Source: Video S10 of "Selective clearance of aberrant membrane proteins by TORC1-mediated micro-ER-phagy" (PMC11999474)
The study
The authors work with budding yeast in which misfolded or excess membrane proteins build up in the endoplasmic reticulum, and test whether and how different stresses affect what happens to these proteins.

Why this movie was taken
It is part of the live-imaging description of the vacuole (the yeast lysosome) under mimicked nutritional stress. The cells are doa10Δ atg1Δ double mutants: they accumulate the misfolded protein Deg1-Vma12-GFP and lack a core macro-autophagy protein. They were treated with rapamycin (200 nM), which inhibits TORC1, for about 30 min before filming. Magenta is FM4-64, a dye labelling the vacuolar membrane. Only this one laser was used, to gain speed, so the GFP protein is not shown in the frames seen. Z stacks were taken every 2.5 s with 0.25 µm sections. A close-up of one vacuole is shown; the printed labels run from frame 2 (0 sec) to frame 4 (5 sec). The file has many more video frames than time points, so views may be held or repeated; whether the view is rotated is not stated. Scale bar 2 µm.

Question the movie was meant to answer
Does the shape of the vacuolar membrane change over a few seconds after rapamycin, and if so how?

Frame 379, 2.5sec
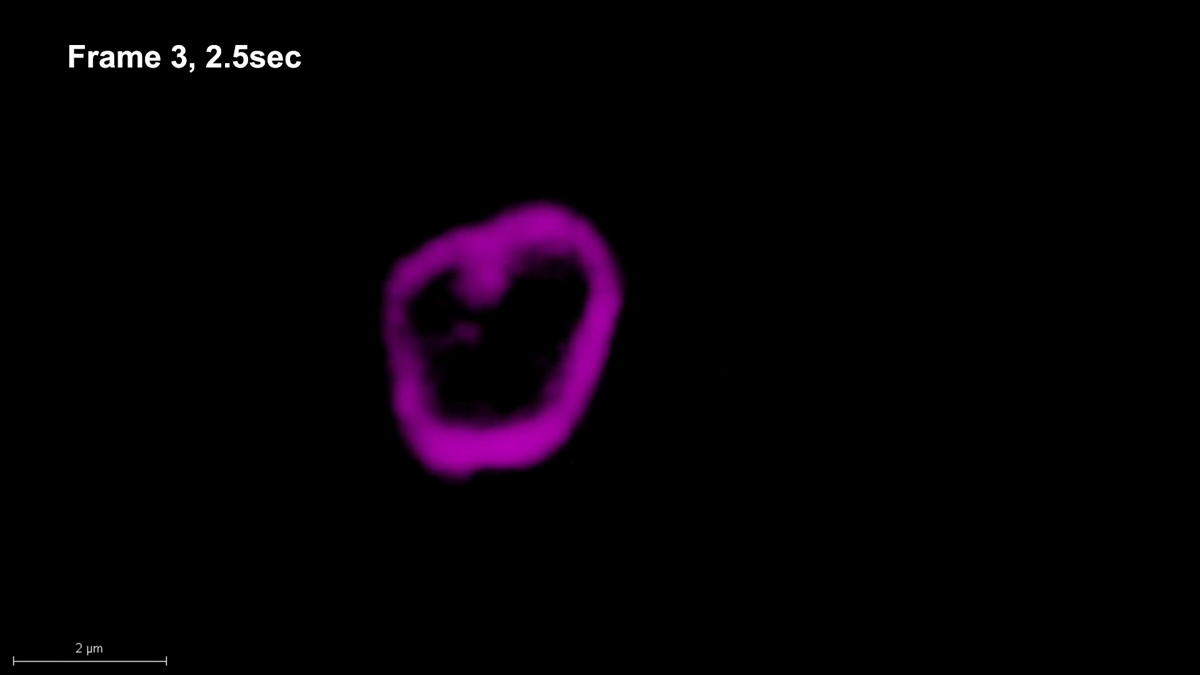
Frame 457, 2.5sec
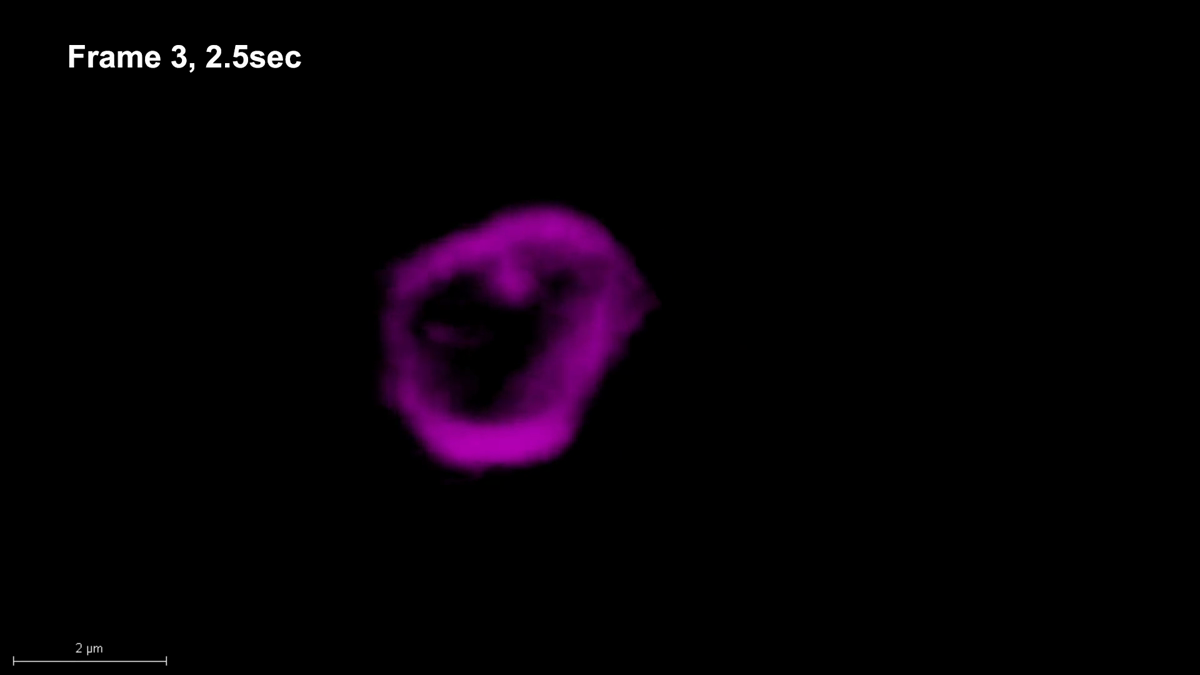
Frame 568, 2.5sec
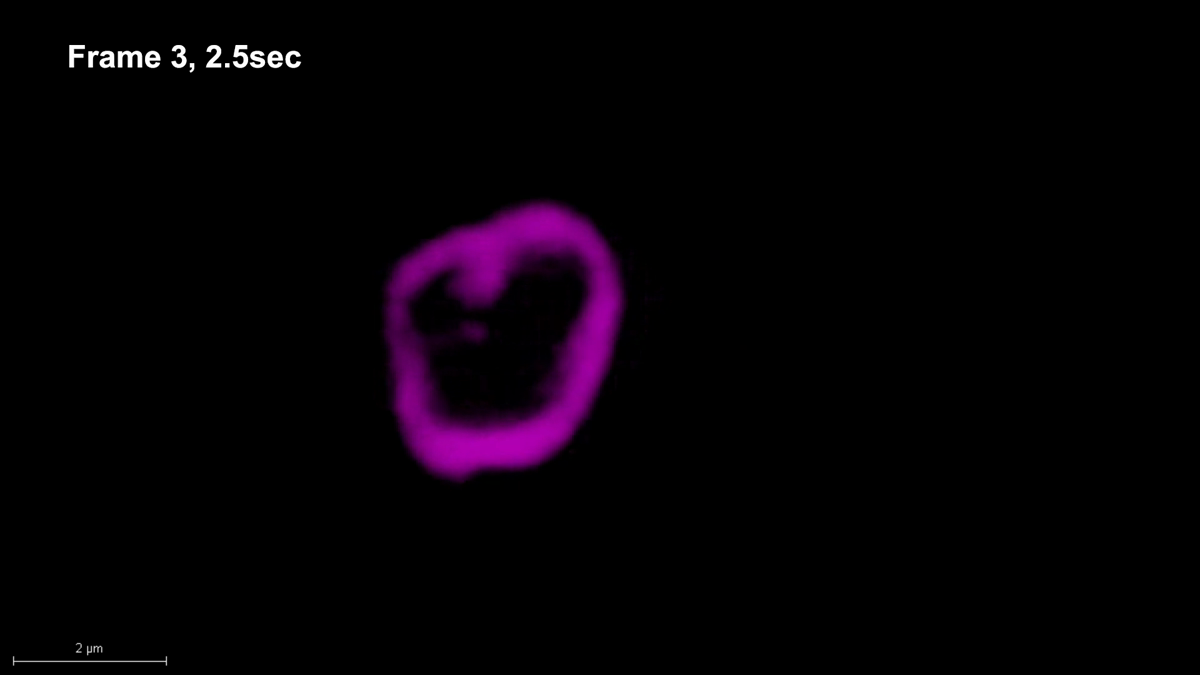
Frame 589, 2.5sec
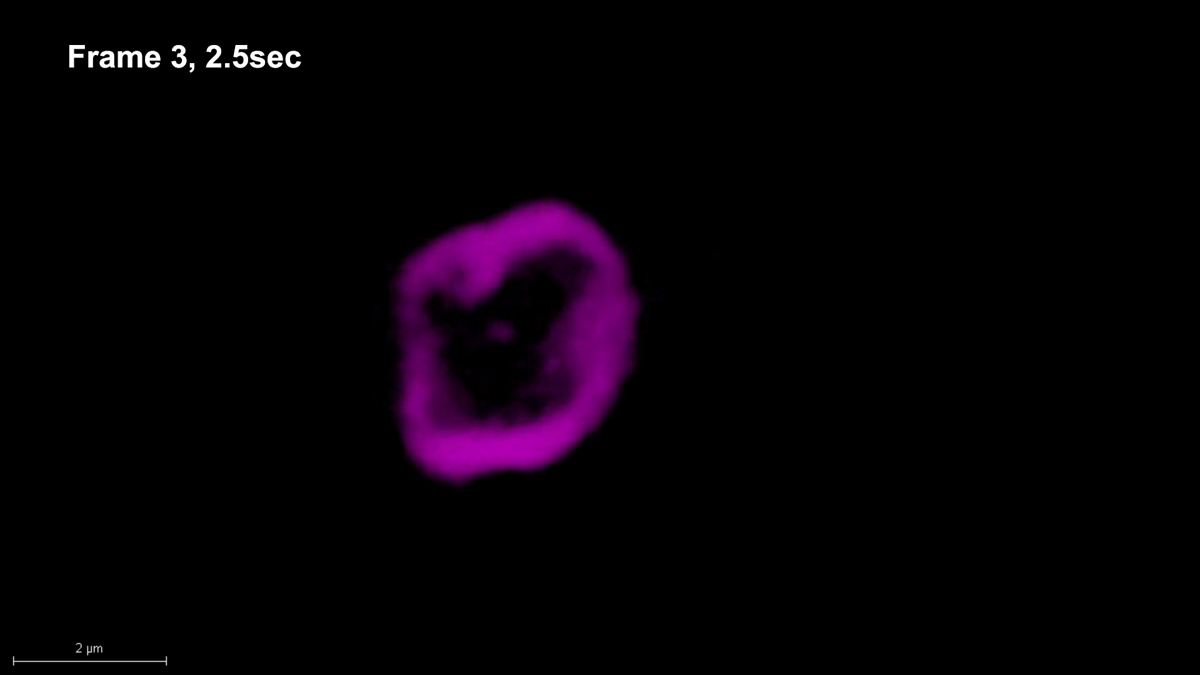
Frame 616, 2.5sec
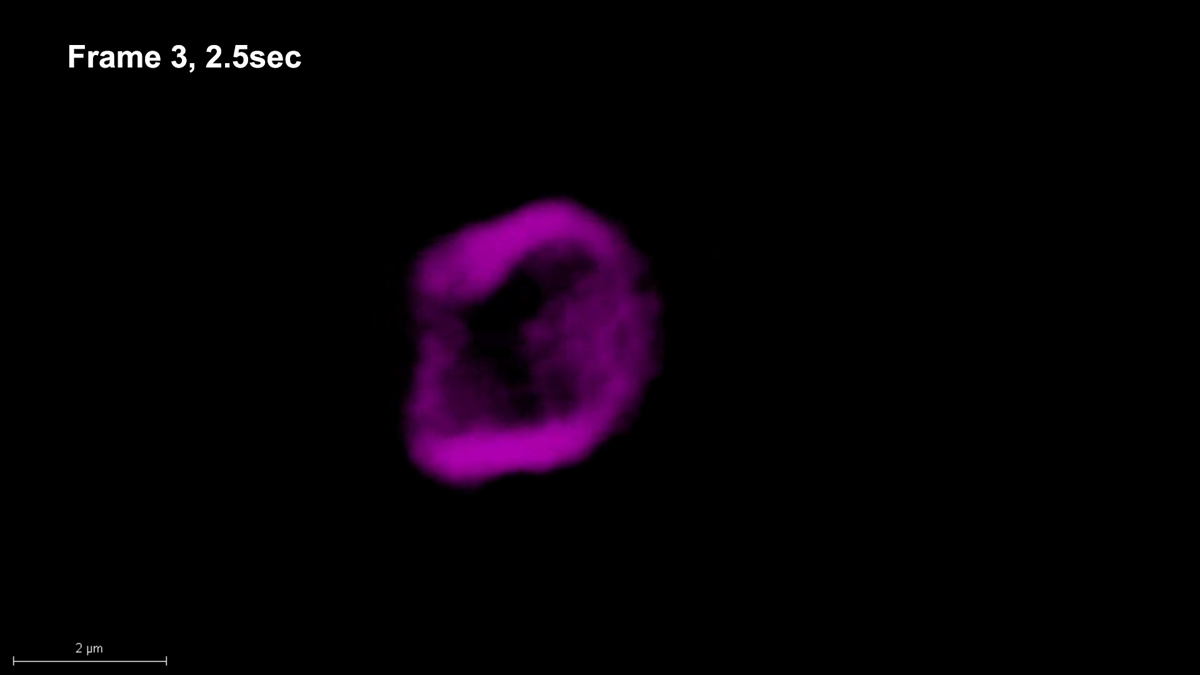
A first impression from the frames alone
A broad, wall-attached infolding is replaced within 2.5 s by an apparently isolated FM4-64-positive body in the same place and depth. At 2.5 sec the knob stays joined to the wall at every angle. At 5 sec a body of about 0.7 by 0.35 µm lies where the knob's tip was, follows the knob's path in the first tilt and is mostly ringed by dark lumen. One reading is microautophagic scission without Atg1. That would be fast, because the knob had at most a slight neck one time point earlier. The other reading is a bent fold whose neck is too thin or too deep to see. The upper end lies close to the wall, and the background notes say a later movie shows the body on a stalk, which weakens scission. No lumen is resolved inside the body, so it may be collapsed, or wrapped tightly around thin cargo.

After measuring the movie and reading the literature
Vacuole infolding looks detached, then joins another wall
In one vacuole of one rapamycin-treated yeast cell, a membrane knob on the upper wall is followed 2.5 seconds later by a body that looks loose inside, but 5 seconds after that the companion movie shows a body in that region joined to the left wall, so pinching-off is not shown.

First, what is missing. No test of membrane continuity could be run: the unrendered stacks are not available, and the cargo protein was not imaged during the event. Everything below rests on one vacuole and one event, with no independent repeat in four other-cell movies that were only lightly examined.

What is seen. The movie is three tilting renders taken 2.5 s apart. At 2.5 s a knob hangs from the upper wall; at 5 s a body of 0.66 x 0.35 µm sits where its tip was. In the first tilt knob and body shift alike, 42 and 45 px, while a faint neighbouring spot moves the other way. In the reverse tilt they shift the same way but unequally, 25 and 15 px, so the depth match is good rather than exact. The body separates from wall at 14% of its peak in the best view and up to 22% face-on, but in the reverse tilt it overlaps wall up to more than half its peak. It looks isolated; it is not shown to be free.

What follows. The longer companion movie shows the same vacuole (compare Figure S3A). The body looks isolated in two volumes, the second of them dim. In the next three it is strongly joined to the left wall: the link survives to 80-98 grey levels, against 19 and 14 before. By eye it sits on a stalk that shortens, and a bright lump stays in the wall. An attempt to follow the signal into the wall failed.

What is inferred. A permanently released vesicle should not do this. A still-attached fold with an unresolved neck fits best, about 55%, although the change from upper to left wall is awkward for it. Release followed by docking or re-fusion is about 23%. A different structure, perhaps part of a left-wall fold, is about 17%. These are judgements. Cause, neck, contents and ESCRT dependence are untested here.

Literature. The source paper arrows this knob and body and reports invaginations opening and closing within about 7 s. It plots the aftermath without, in the passages read, discussing it. Invagination of the yeast vacuole without core autophagy genes is established in PMC4163648. What remains is one unexplained change of attachment wall, worth checking in the original stacks but not a finding yet.

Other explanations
(1) Scission from the upper wall, then docking or re-fusion at the left wall; about 23%. FOR: place and first-tilt depth match the knob; isolation in 2 volumes. AGAINST: isolation is only at display level, overlap with wall up to level 84 in the reverse tilt, and the body is joined to wall within 5 s. No test of re-fusion was possible.
(2) The knob retracted and the body is a different structure, for example the tip of a left-wall fold; about 17%. FOR: a left-wall tongue at 5 s and a faint satellite at 2.5 s at another depth; reverse-tilt shifts of knob and body differ (-25 against -15 px); the later stalk is on the left wall. AGAINST: the first-tilt shift matches the knob (+45 against +42), not the satellite (-34).
(3) Slab or display artefact as the sole cause; about 5%, though it overlaps with the best explanation. FOR: brightness varies between volumes; the separation level differs between like views. AGAINST: the gap shows in several tilt views and in both renders of the same volume. All percentages are judgement.

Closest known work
Nearest: PMC11999474 (source; passages and figures opened): the same event, called an invagination that opens and closes. What is left as new is only the apparent change of attachment from upper to left wall, plotted in Figure S3A but not discussed in passages read.
PMC4163648 (passages opened): yeast ER whorls enter the vacuole by membrane invagination without core autophagy genes; its introduction cites autophagic tubes that release small vesicles at their tips (Müller et al. 2000, not opened). Same topology and Atg independence; differs in stress (DTT) and, in passages read, in using electron micrographs at hours rather than seconds.
PMC12934144 (passages opened): review defining microautophagy as invagination or protrusion followed by pinching-off; no seconds-scale tracking in passages read.
PMC5805771 (abstract opening only): heat-stressed yeast show accelerated vacuole invaginations and vesicle-like forms without Atg1; possibly closer in kind, not opened.
PMC7542719 and PMC6744375 (abstract openings only): ESCRT and TORC1 in microautophagy.

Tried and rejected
Wrong crop in the first view. supplement-17 opened as a possible Video S9 but shows a two-colour vacuole resembling Figure 4C; supplement-2 then matched Figure S3A. The isolated-body detector found 1 of 2 visibly isolated volumes, so its negatives count for little. The bottleneck at 20 s was invalid because both seeds fell on one lump. The signal-share measure failed because the box jumped between body and wall and total brightness varied; it neither supports nor excludes uptake of the body into the wall. Two decoded folders that I did not open were glimpsed in a check and not counted. Tilt angle was not calibrated, so depths are compared in pixels only. No tool calls remained for further tests.

